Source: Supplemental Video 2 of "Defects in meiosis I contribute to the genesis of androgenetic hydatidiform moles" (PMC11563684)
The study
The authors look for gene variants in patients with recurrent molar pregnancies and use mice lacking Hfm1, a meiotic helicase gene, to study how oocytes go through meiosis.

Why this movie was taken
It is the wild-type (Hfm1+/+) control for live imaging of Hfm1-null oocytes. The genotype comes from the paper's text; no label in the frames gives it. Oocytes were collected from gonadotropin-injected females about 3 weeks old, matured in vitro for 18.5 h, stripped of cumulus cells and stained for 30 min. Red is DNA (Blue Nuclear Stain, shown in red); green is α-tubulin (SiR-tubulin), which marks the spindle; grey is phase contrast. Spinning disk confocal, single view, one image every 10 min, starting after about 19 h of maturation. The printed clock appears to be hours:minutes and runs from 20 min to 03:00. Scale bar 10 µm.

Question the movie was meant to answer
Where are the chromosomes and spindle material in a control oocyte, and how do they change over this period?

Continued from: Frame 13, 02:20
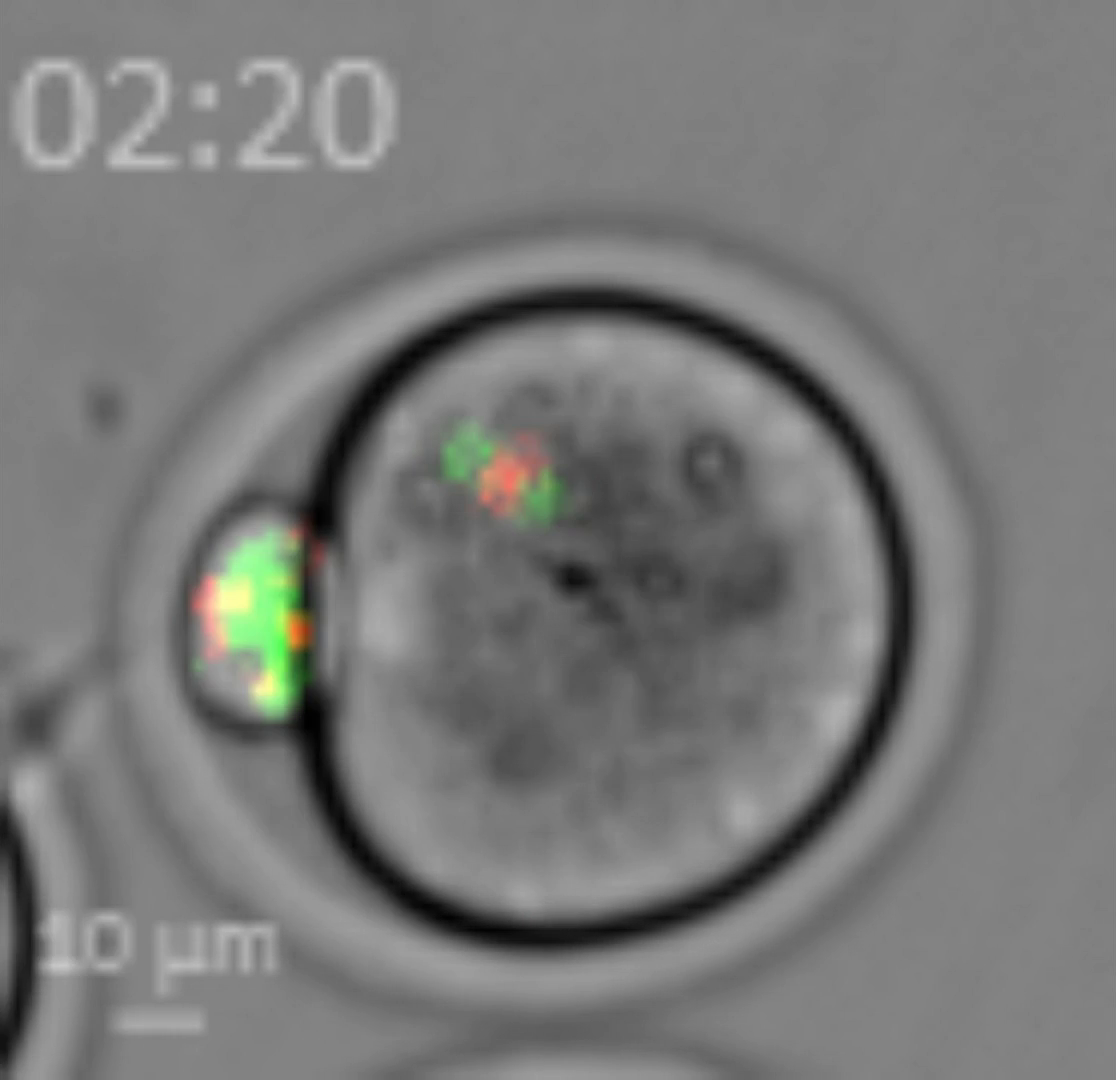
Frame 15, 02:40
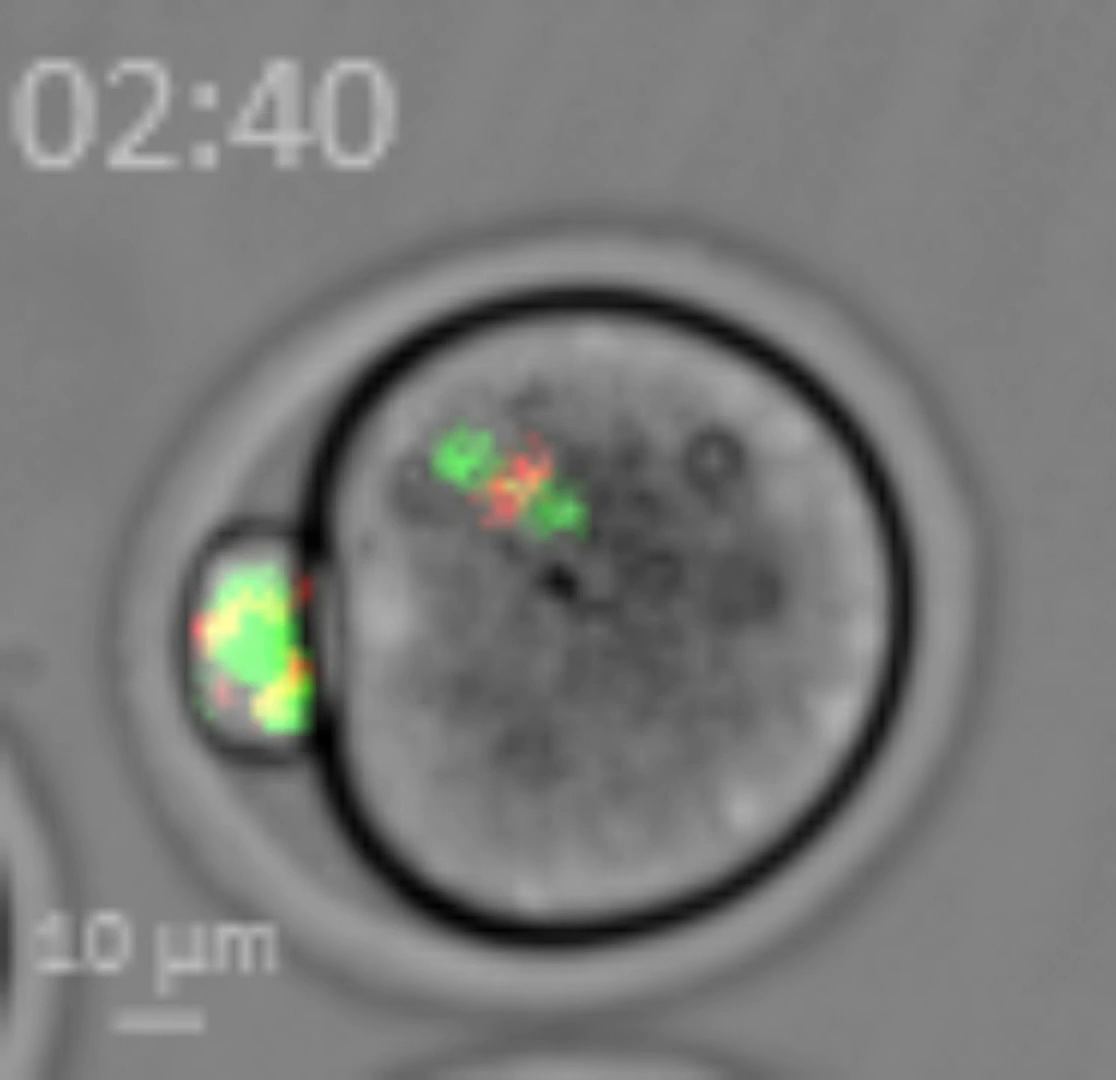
The egg now has its most convincing bipolar spindle so far, with its chromosomes aligned across the middle. The distance between tubulin patch centres grows from about 10 to 12 µm by 02:30 and then holds, mainly because the inner patch lies farther from the cortex. The spindle may be lengthening, levelling into view, or just being detected farther toward its pole. Anaphase fits poorly, because the chromosomes form one bar, nearly perpendicular to the axis, and neither half follows a patch. The bar is compact at 02:30 and ragged at 02:40, but does not split.

The axis keeps its angle, so the earlier pivot has paused. It points obliquely toward the visible cortex, whereas metaphase II mouse spindles usually lie parallel to it. This spindle may instead lie beneath cortex above or below the plane, which one view cannot show.

The polar body slows, sliding only about 3 µm. Its tubulin rounds into a dense mass, still overlapped by scattered DNA.

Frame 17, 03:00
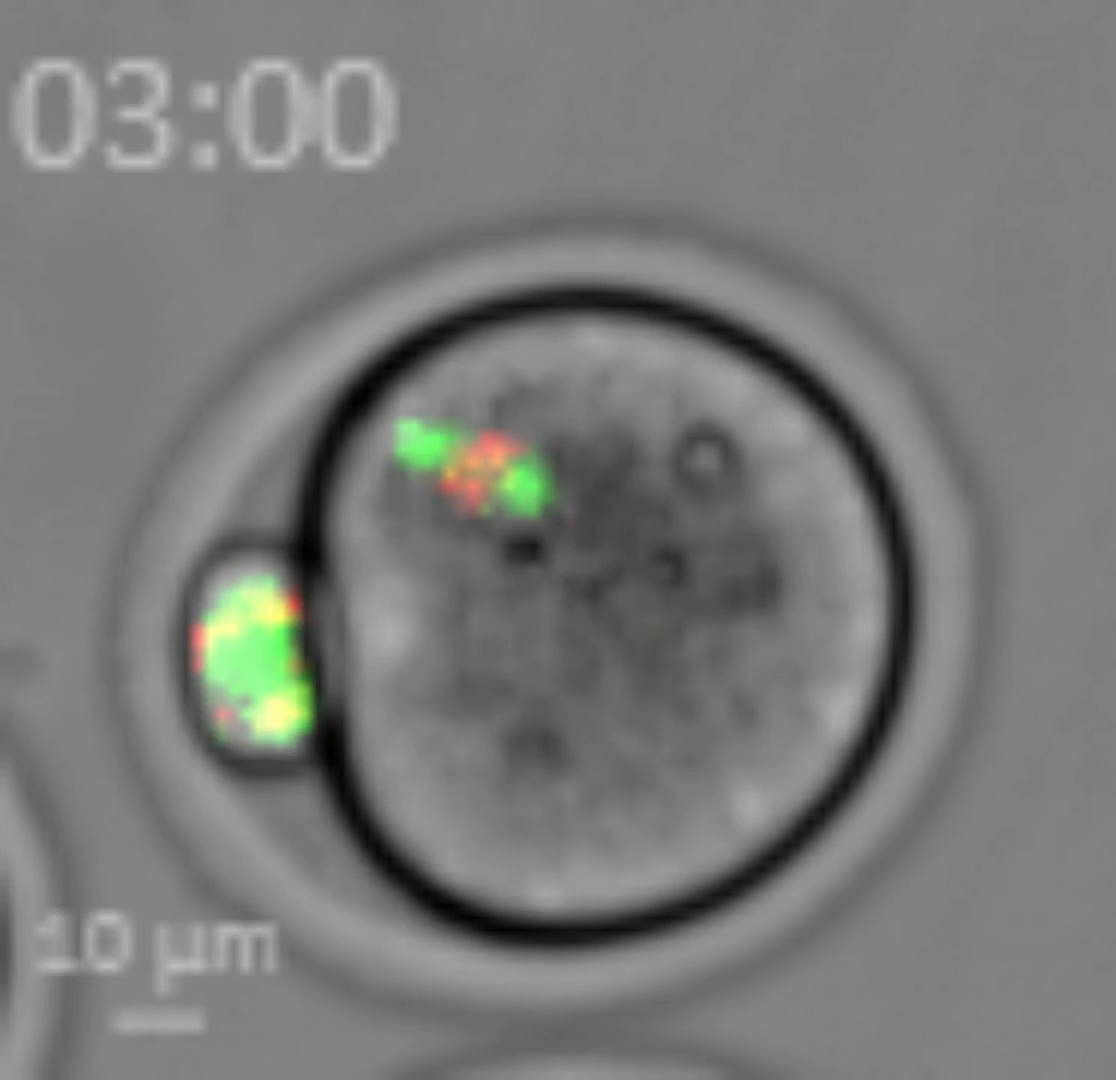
The egg still holds its chromosomes between two spindle halves as the assembly moves about 4 µm outward, mostly after 02:50. The outer tubulin patch's gap to the cortex narrows from roughly 10 to 6 µm. A dark granule beside the inner patch moves about 5 µm with similar direction and timing, while a farther vesicle and the polar body hardly move. Local cytoplasmic flow is therefore more likely than whole-egg rolling. In other work, actin-driven streaming pushes the metaphase II spindle toward the cortex (PMC8448345), but actin is unlabelled here.

The axis turns by roughly 10° after 02:50, ending the pause I noted. Both patches brighten and remain about 12 µm apart, with an outer span near 17 µm. Tubulin flecks overlap the ragged chromosome mass, but the signal between the patches stays near 30% of their peak brightness, as at 02:40. The overlap has therefore risen in step with the patches and does not by itself show new bridging microtubules.

No chromosome set separates during the recording, which fits stable metaphase II arrest in this control. Continued dye loading may explain some brightening. The polar body's tubulin fills more of it, but parts are now at the display's maximum, so its true density cannot be followed.

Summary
This wild-type egg has finished meiosis I, in which an off-centre spindle leaves one chromosome set in a small polar body and keeps the other. In other work, cytostatic factor then holds the egg at metaphase II until fertilisation (PMC1794241). Here the retained chromosomes stay in one cluster from 20 min to 03:00 and never separate into two sets.

Tubulin is undetected around them at 20–40 min. A speck appears at 50 min, faint signal lies on both sides from 01:00, and two clear patches flank the DNA from 02:00. These are probably spindle halves, their centres about 10 µm apart and then 12 µm from 02:30, when their outer edges span about 17 µm. Between 02:40 and 03:00 the assembly moves about 4 µm toward the cortex.

Polar body tubulin grows from separate patches to a dense mass among scattered DNA. The polar body also slides along the egg, mostly between 01:20 and 02:20, while the egg itself changes from oval to nearly round (length-to-width ratio about 1.20 to 1.05). SiR-tubulin loading could contribute to every gain in tubulin signal, so spindle assembly during the movie is unproven. In the paper's other movie, tubulin around the DNA also goes from undetected to bright, between about 40 and 70 min, which fits shared loading kinetics without proving them.

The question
The movie answers partly. Chromosome position is clear in this view: the egg's DNA remains one off-centre cluster, 17–24 µm in from the nearest visible cortex, and the rest lies as clumps in the polar body (20 and 03:00). Metaphase II spindles normally lie close and parallel to the cortex (PMC8448345), so this one may sit beneath cortex above or below the plane. Spindle material is seen first only in the polar body (20), then as faint specks beside the egg's chromosomes (01:00), as groups on both sides (01:40), and as two patches flanking the DNA (02:20, 03:00). This fits a bipolar metaphase II spindle with no anaphase II.

It is less clear whether the spindle assembled during recording or became detectable as dye loaded. Fibres, individual chromosomes and the spindle's three-dimensional angle are unresolved, and this is a single egg.

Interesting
1. The spindle axis turns by roughly 40° between 01:40 and 03:00, in the same sense as the polar body's slide, while a large vesicle hardly moves. It starts pointing almost straight at the nearest visible cortex and ends about 20° oblique to that direction. The spindle may pivot within flowing cytoplasm. Confidence is moderate for the turn and low for the cause, because changing tilt could mimic it. Z-stacks with labelled actin, with and without Arp2/3 inhibition, would test this.

2. The polar body travels about 35 µm and changes from a flattened to a rounder form as the egg rounds up, ending well away from the spindle. It may lose adhesion or its midbody tether, or the rounding egg may give it room to slide. Confidence is high for the movement and low for the mechanism. Membrane and midbody labels would show when the connection breaks, and this matters because the polar body is often used to locate the spindle.

3. Polar body microtubules may polymerise around its chromosomes without forming a clear bipolar spindle, perhaps because pole components are limited. Confidence is low, given dye loading and a display that saturates there late in the movie. EGFP-tubulin expressed before maturation, nocodazole washout and pericentrin staining would separate assembly from dye uptake.

